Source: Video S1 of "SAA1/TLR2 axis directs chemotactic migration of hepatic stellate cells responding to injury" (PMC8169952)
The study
The authors use mouse liver injury models and cultured cells to test whether serum amyloid A1 (SAA1), an acute phase protein made by hepatocytes, influences the movement of hepatic stellate cells, and which receptor and signals might be involved.

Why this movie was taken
It is the agarose spot assay with SAA1; a companion movie uses a spot containing PBS. A drop of 0.5% low melting point agarose containing recombinant human SAA1 is set on a culture plate, and a suspension of LX-2 cells (a human hepatic stellate cell line) is added around it. Single panel, grey-level phase-type transmitted light, no fluorescent marker. The spot is not labelled in the frames; the nearly cell-free area left of the curved border at the start is presumably the spot. The printed clock (h:min:s) runs from 0 to 39:52:02, 93 frames, about 26 min apart. Scale bar 100 µm.

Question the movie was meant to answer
How do LX-2 cells behave over time next to an agarose spot containing SAA1, including at its border?

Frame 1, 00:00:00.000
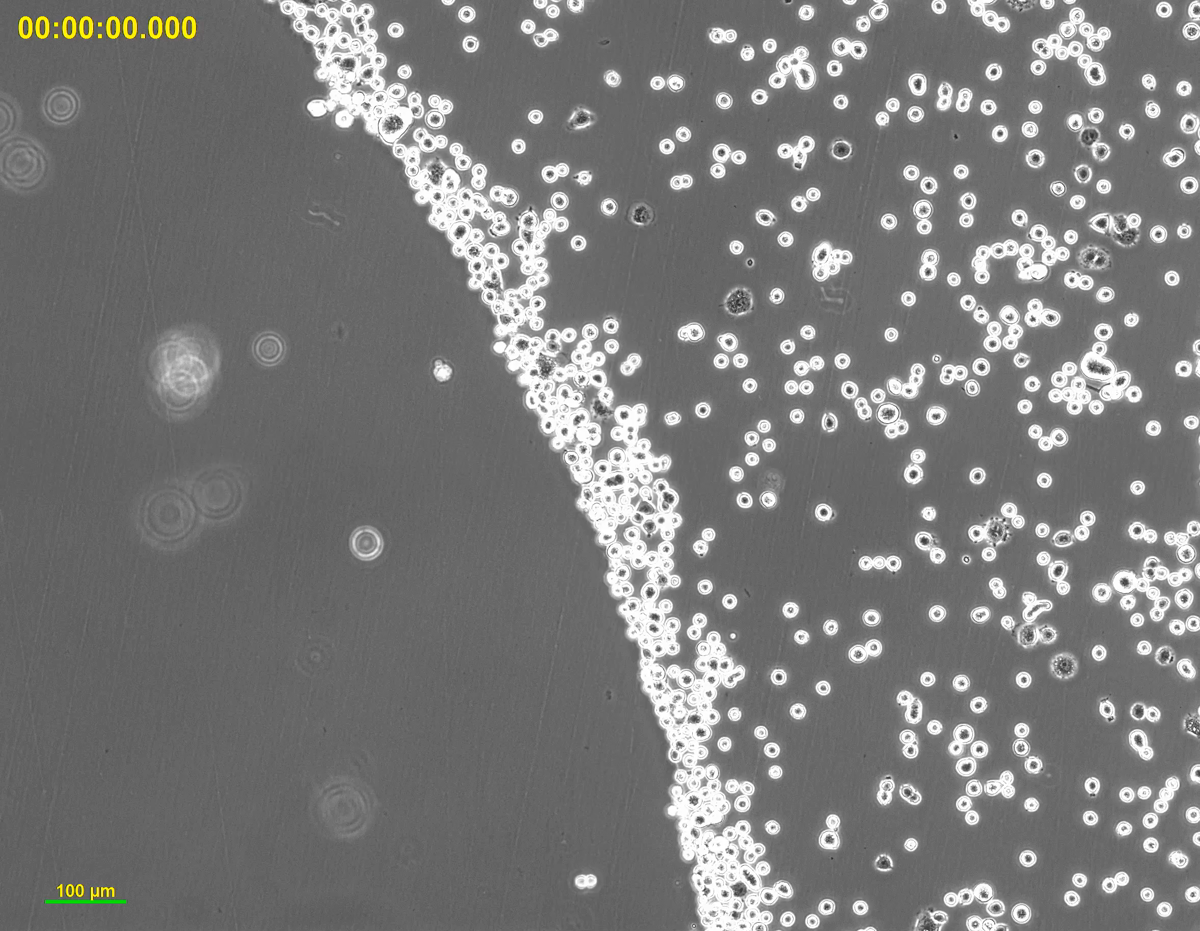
Hepatic stellate cells are the liver's pericyte-like cells. After injury they activate, migrate toward damage and lay down collagen. LX-2 is a human line of the partly activated type, and such cells move by pushing out actin-rich lamellipodia, gripping the substrate through integrins and pulling up the rear with myosin. SAA1, released by hepatocytes in the acute phase response, can act through receptors such as FPR2 and TLR2 in other cells. Here it should diffuse out of the agarose, probably giving a gradient that is steepest early and fades over hours. The assay asks whether LX-2 cells cross the border, stop at it or move away.

At time zero the cells have barely attached. Most are round and strongly refractile, single or in small clumps, while a few flatter, darker, granular ones may be starting to spread. They are packed several deep along the gel edge, but this cannot yet be read as attraction: suspended cells probably settled or rolled against the gel's sloping rim. The presumed spot is almost empty, and the blurred ringed bodies over it are probably cells or debris lying on the gel, above the focal plane. Agarose itself offers integrins little to bind, so entry may require crawling beneath it.

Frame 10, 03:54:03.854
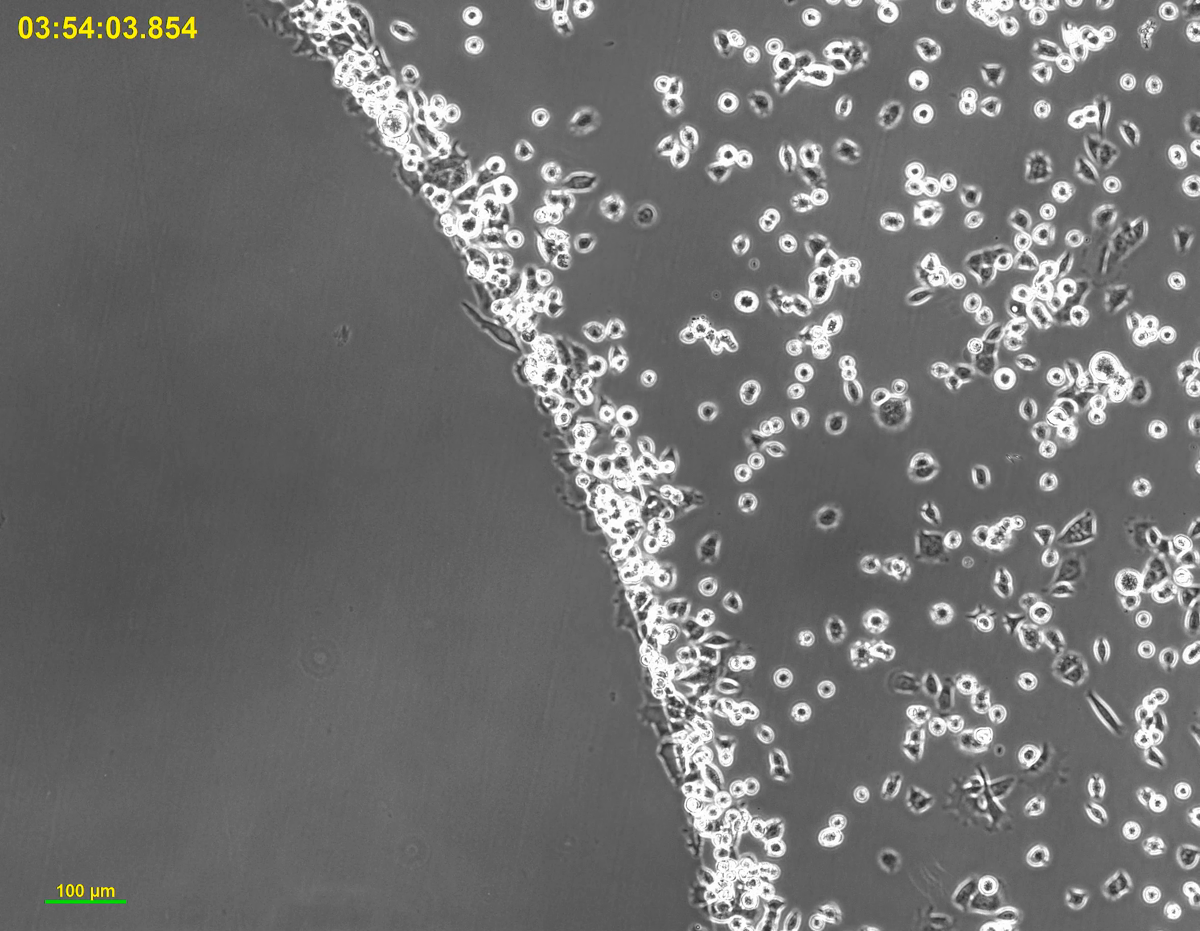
The LX-2 cells are changing from suspended spheres into adherent, polarising cells. Integrins are probably engaging proteins adsorbed to the plate while actin flattens the cell margin, so refractile halos give way to darker polygons, spindles and a few spiky shapes. Spreading is staggered: a few cells flatten within the first 1–2 h, and many are still round at nearly 4 h. Away from the gel they mostly spread where they landed, with no obvious shared drift toward the spot.

At the border, the first hair-thin dark protrusions pass the packed rim by about 52 min and are clear by 1 h 18 min. They now form a ragged fringe of flattened cells, only about a cell length deep. Such flatness suggests they are wedging beneath the gel onto plastic, the route that chemokine-responsive cells take in other agarose spot assays (PMC5430824). SAA1 could be drawing them in, but crowding at the rim would also push cells outward.

Most blurred bodies over the spot are gone within the first hour, and the odd floater still drifts by later, so they were loose material, not cells attached to agarose.

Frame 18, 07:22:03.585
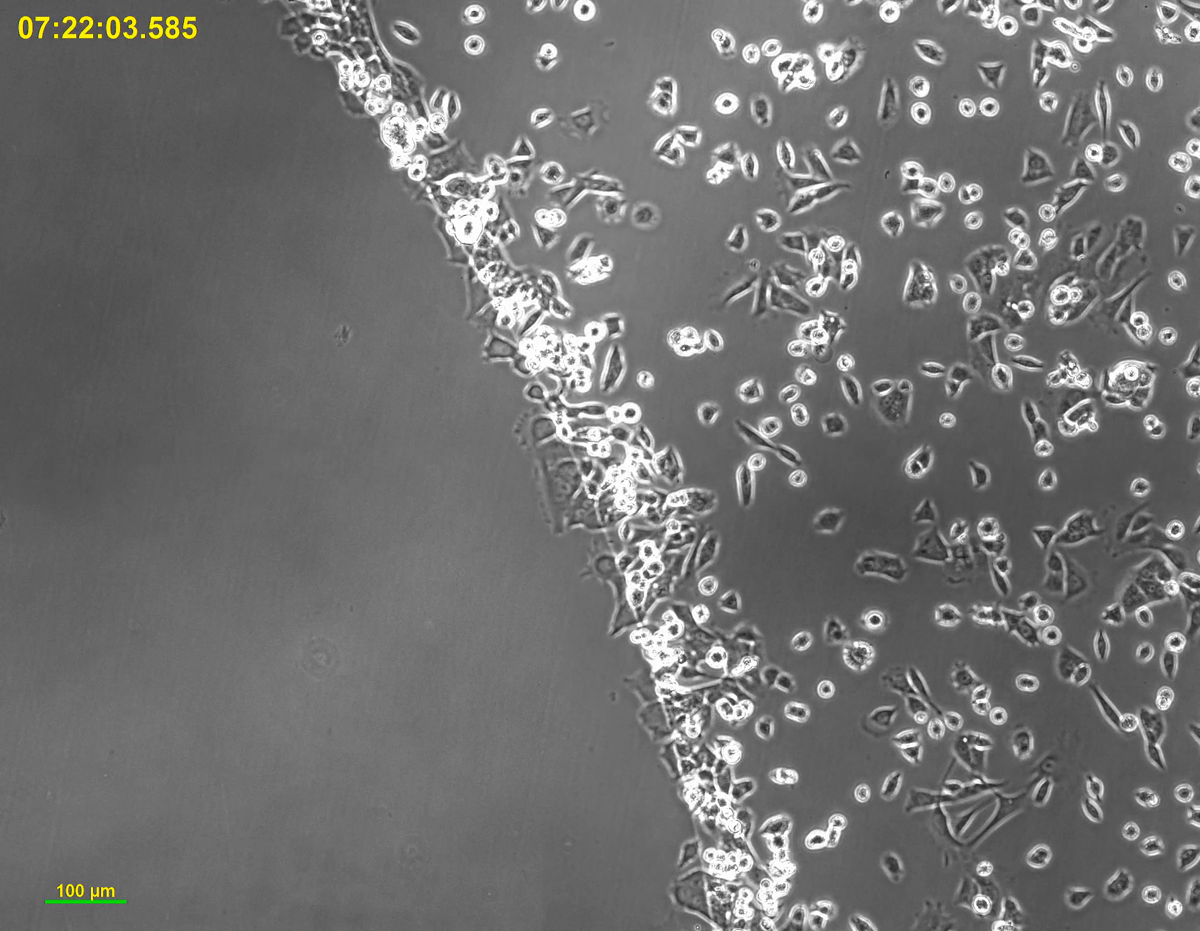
The LX-2 cells at the rim are turning thin protrusions into broad, flat lamellae. Along the middle of the border, a sheet-like front is recognisable by about 5 h 40 min and by 7 h 22 min lies roughly 30-40 µm beyond the earlier fringe. Actin polymerisation is probably driving this front while new integrin contacts hold it, and its thinness again fits a cell squeezed between gel and plastic. Entry is patchy: the upper border hardly advances, and no cell has detached into the spot. Local variation in gel adhesion or cell density could explain that as well as SAA1 could.

Rim cells also flatten on the plate side, so relief of crowding remains a good alternative to attraction. Farther away, round cells and clumps keep opening into polygons and spindles, while many recognisable cells stay nearly where they attached. Spreading therefore still outweighs travel, with no clear collective movement toward or away from the spot.

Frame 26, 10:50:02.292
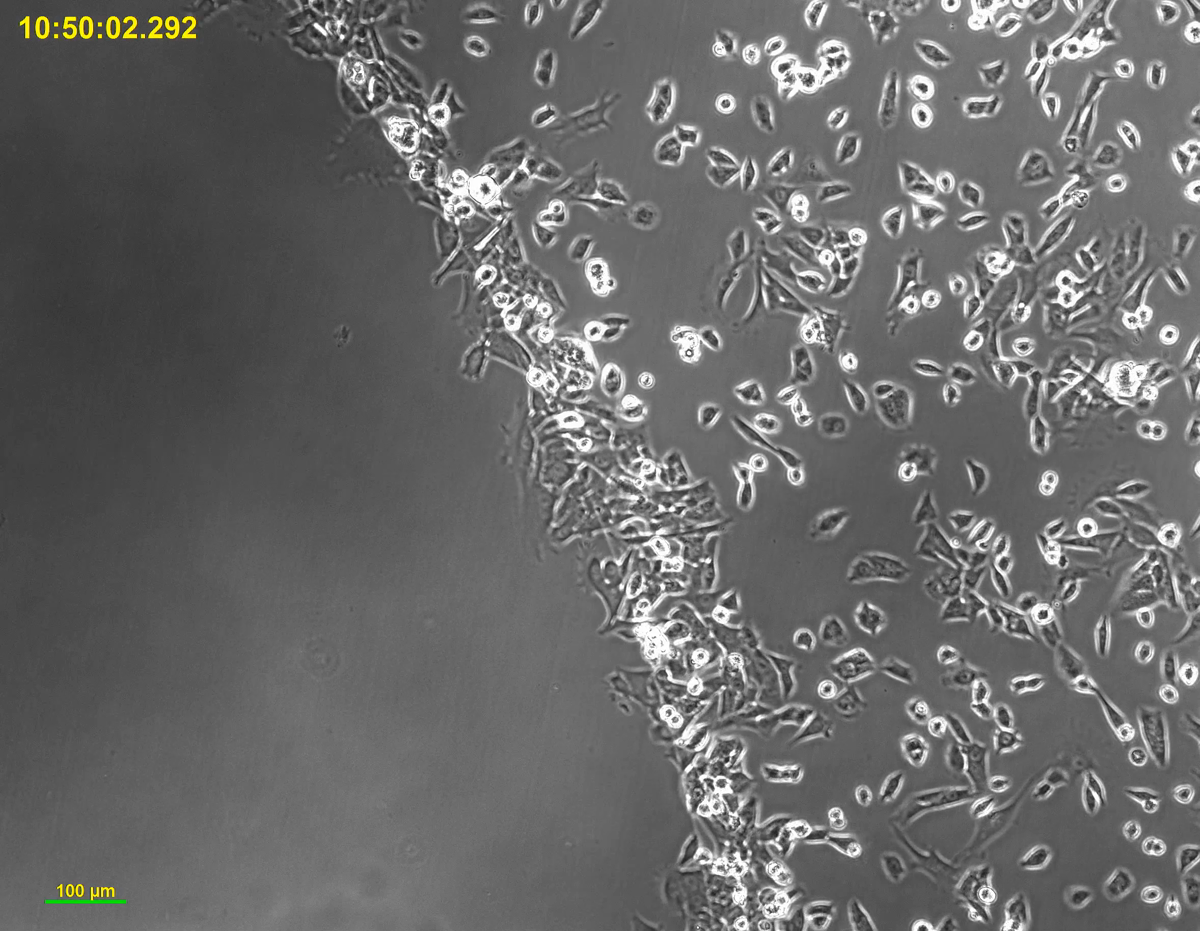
The LX-2 cells at the rim are converting from a heap into a flatter, interwoven band. Many refractile cells have spread into spindles and polygons, probably as actin-driven flattening and integrin adhesion use the remaining open plastic. The band widens in both directions: rim cells reach farther onto the plate, while very thin lamellae pass under the presumed gel. Crowding alone is a weaker explanation than it first seems, because in the paper's two companion spot movies equally packed rims spread only onto the plate and leave a clean edge at this time. A looser gel seal here could still matter.

The middle front gains only about 20-30 µm. In the upper-middle part, one small cell slips just free of the rim between about 8:14 and 9:06, touches a neighbour again by 9:32 and stays linked to the band by its tip, so entry is tentative and reversible. The upper border, which had hardly advanced, sends out a faint lamella about 50-80 µm long late in the interval, apparently from one very broad cell.

On the plate, clumps open into flat patches, but many isolated cells barely shift. At least one round cell becomes a tight pair in place, probably by division, so proliferation may begin adding to cell density.

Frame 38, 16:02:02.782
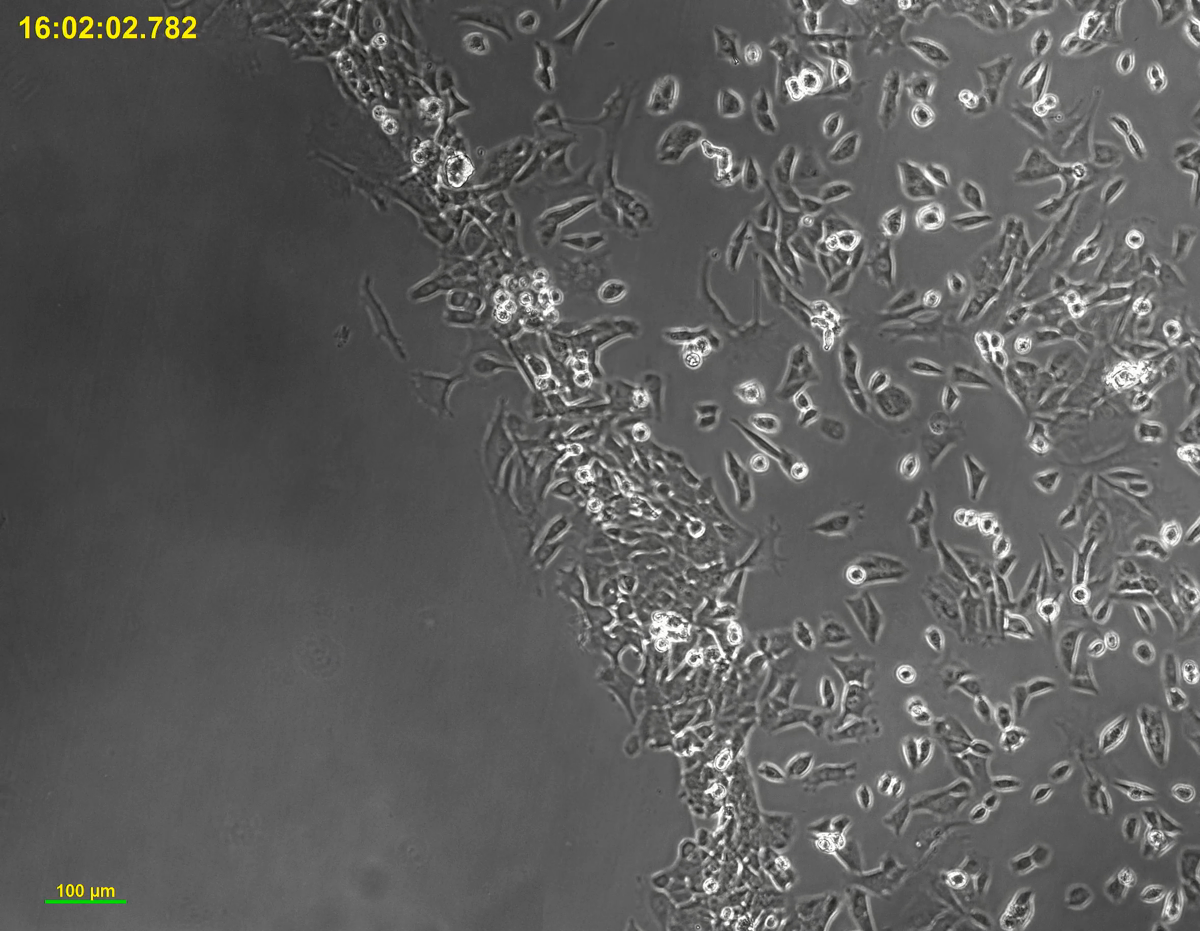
The LX-2 cells now move from pushing out attached lamellae to invading singly. From the upper-middle border, the small cell that had been tip-linked to the band loses its last visible contact by about 13:00, becomes branched and ends roughly 60-70 µm farther into the presumed spot than it lay at 10:50. By 14:44 a spindle cell also lies free, after a forked protrusion had reached out from the upper-middle border. Crowding may have started this exit, but a separated cell is no longer pushed by neighbours, so its advance probably depends on its own actin protrusion, adhesion and myosin-driven rear release. The spindle now lies roughly parallel to the border, so steering up an SAA1 gradient is not evident.

Entry stays patchy: the upper fringe becomes elongated cells, the middle sheet gains only about 20-30 µm, and the lower border barely moves. The band also continues spreading toward the plate, where clumps loosen into spindles without obvious collective drift. Chemoattraction, random motility and weak gel adhesion all remain possible.

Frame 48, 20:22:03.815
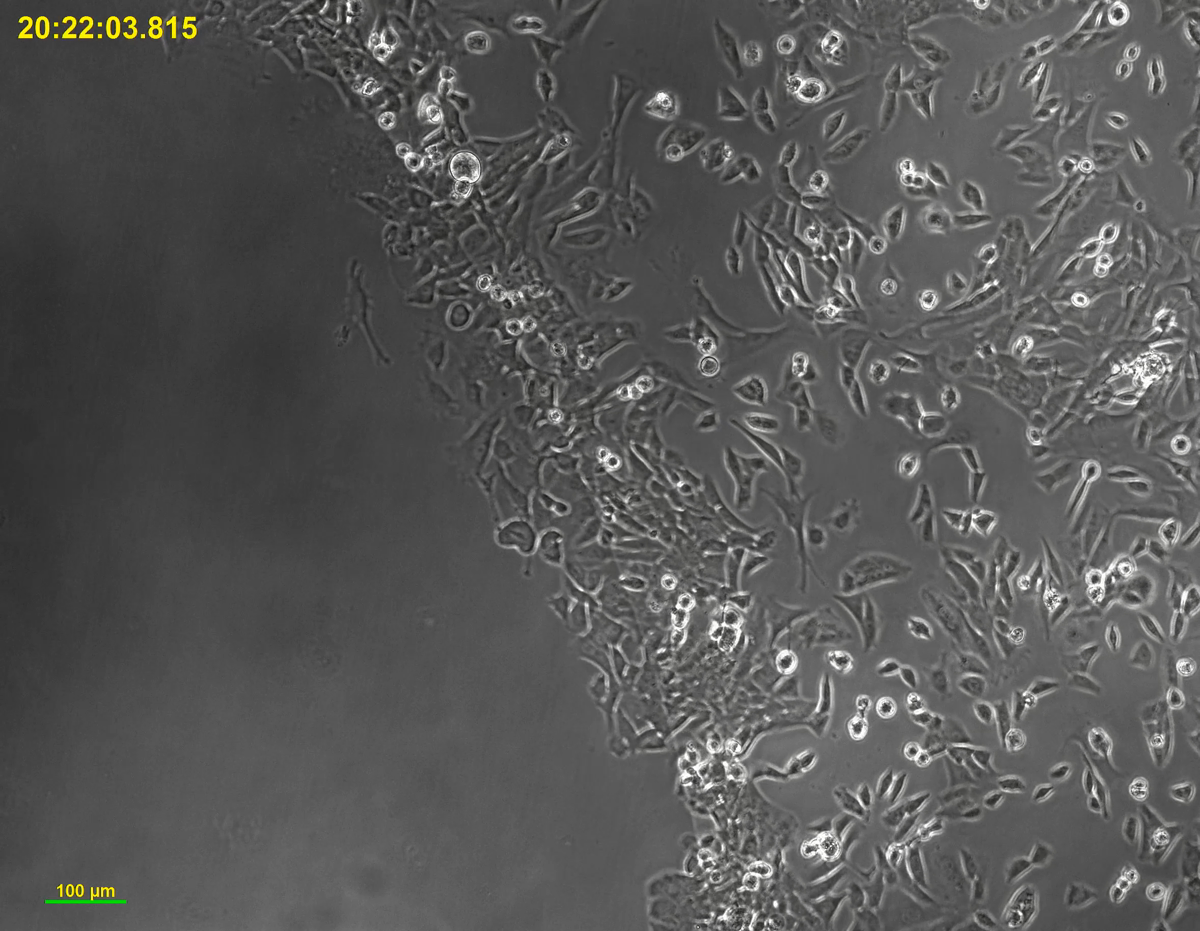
The LX-2 cells at the border are now consolidating their entry rather than sending out more lone invaders, and one invader divides inside the presumed spot. The separated branched cell swings into line behind the spindle from 16:28, rounds into a low-contrast disc by 17:46, is a doublet at 19:04 and has become two flat cells by 19:30. Rounding and cleavage therefore proceed under the gel, which must yield enough to allow them; other work shows that cells differ in how well they round and divide beneath a stiff hydrogel (PMC7063569).

The middle margin creeps in by about 20-35 µm in over four hours and the lower border hardly moves. The fine upper processes draw back while the broad thin lamella there persists and cell bodies fill in beside it. The separated spindle changes shape but ends only about 20 µm deeper, still roughly parallel to the border. It keeps remodelling its protrusions without persistent travel, which gives little support to strong SAA1-directed steering, though confinement or a faded gradient could also hold it back.

On the plate, a spindle rounds up by 17:20, becomes a pair by 18:12, and both daughters have flattened by 19:04. Proliferation is thus adding cells on both sides of the border.

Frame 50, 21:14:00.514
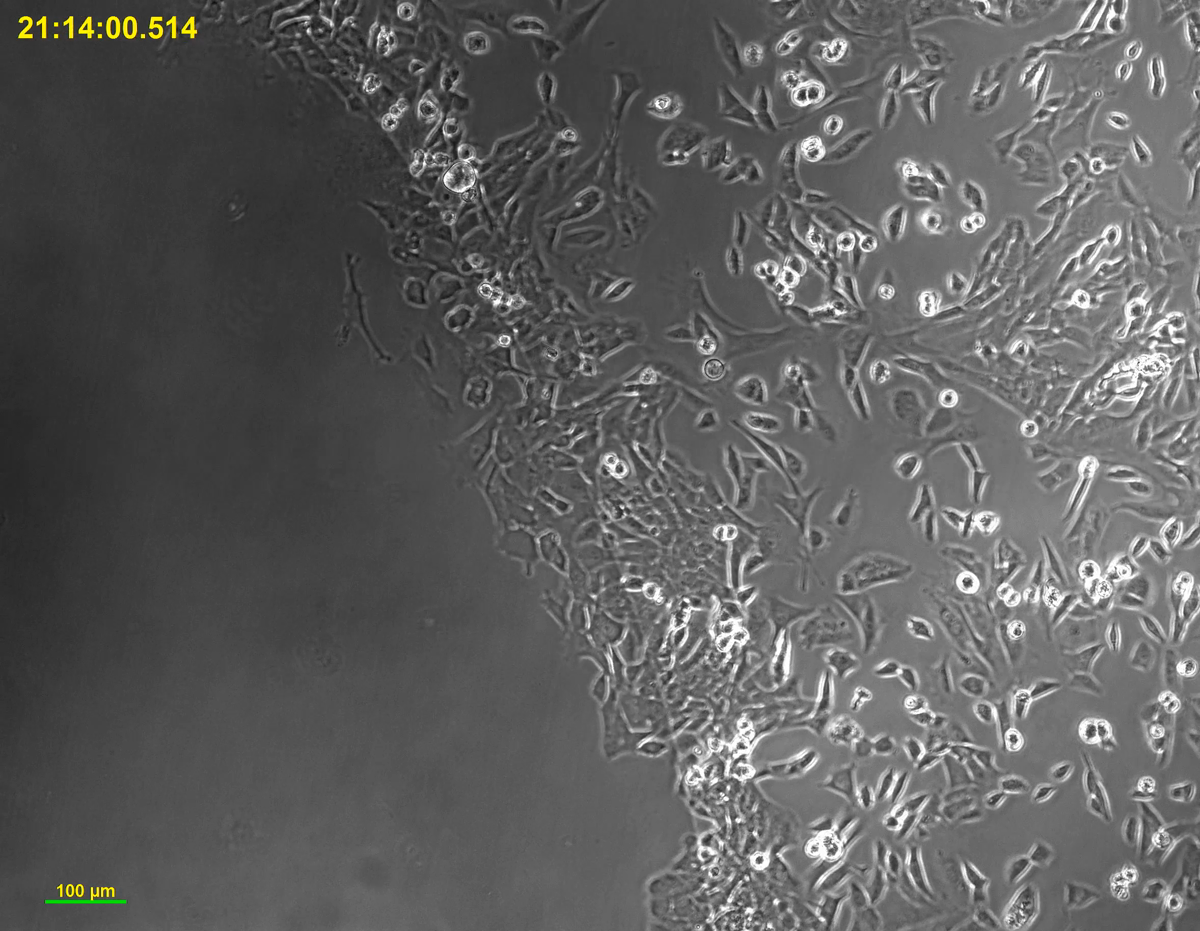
The LX-2 population is mainly multiplying over this interval, with little further entry into the presumed spot. Several plate cells follow the mitotic sequence: a flat cell within the plate population rounds by 20:48 and is a tight pair by 21:14, while other cells round in a nearby fan-shaped cluster and pairs appear there. Rounding probably reflects loosened adhesions and a stiffened actomyosin cortex, followed by cytokinesis.

Division also continues at the invading margin. A dim, disc-like cell at 20:48 becomes a constricted, blebbing doublet by 21:14; its low refractility would fit rounding under a confining gel. Farther along, a lobed margin cell blebs at 20:48 and is replaced by flatter cells, though division there is less certain.

The front shifts by only about 10 µm in places, and the separated spindle narrows but barely travels. Local proliferation can therefore raise density on both sides of the border without directed migration, making cell counts alone weak evidence for SAA1 attraction.

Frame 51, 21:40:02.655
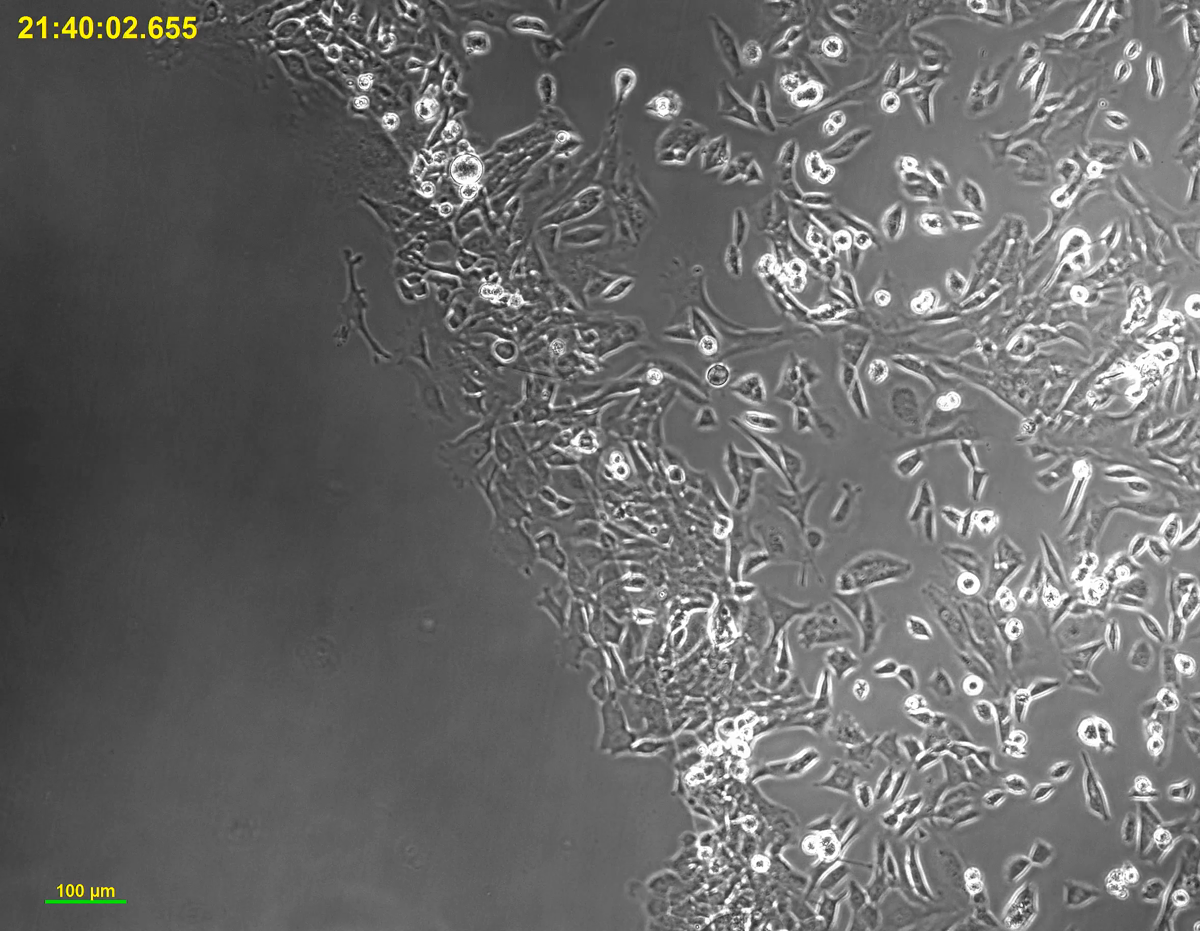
The LX-2 cells are still dividing, and some are completing division and re-spreading, while the front moves too little over these 26 minutes to judge entry into the presumed spot. At the invading margin, the constricted doublet is replaced by flatter, less distinct cells. This supports the earlier reading of division under the gel, with daughters probably rebuilding integrin adhesions as cortical tension falls. Two disc-like neighbours also become angular, but no clear doublet marks them as dividing. Just behind them, a new bright-rimmed round cell may be entering mitosis.

On the plate, several round cells become pairs, one tight pair flattens, and another cell rounds up in the fan-shaped cluster. Near the upper band, a flat cell gathers into a refractile body while keeping a thin tail; this could be mitotic rounding or rear retraction.

The separated spindle reshapes its fine branches without travelling. At the margin's usual creep of a few micrometres per hour, so short an interval says nothing for or against SAA1-directed steering, whereas division can be followed within it.

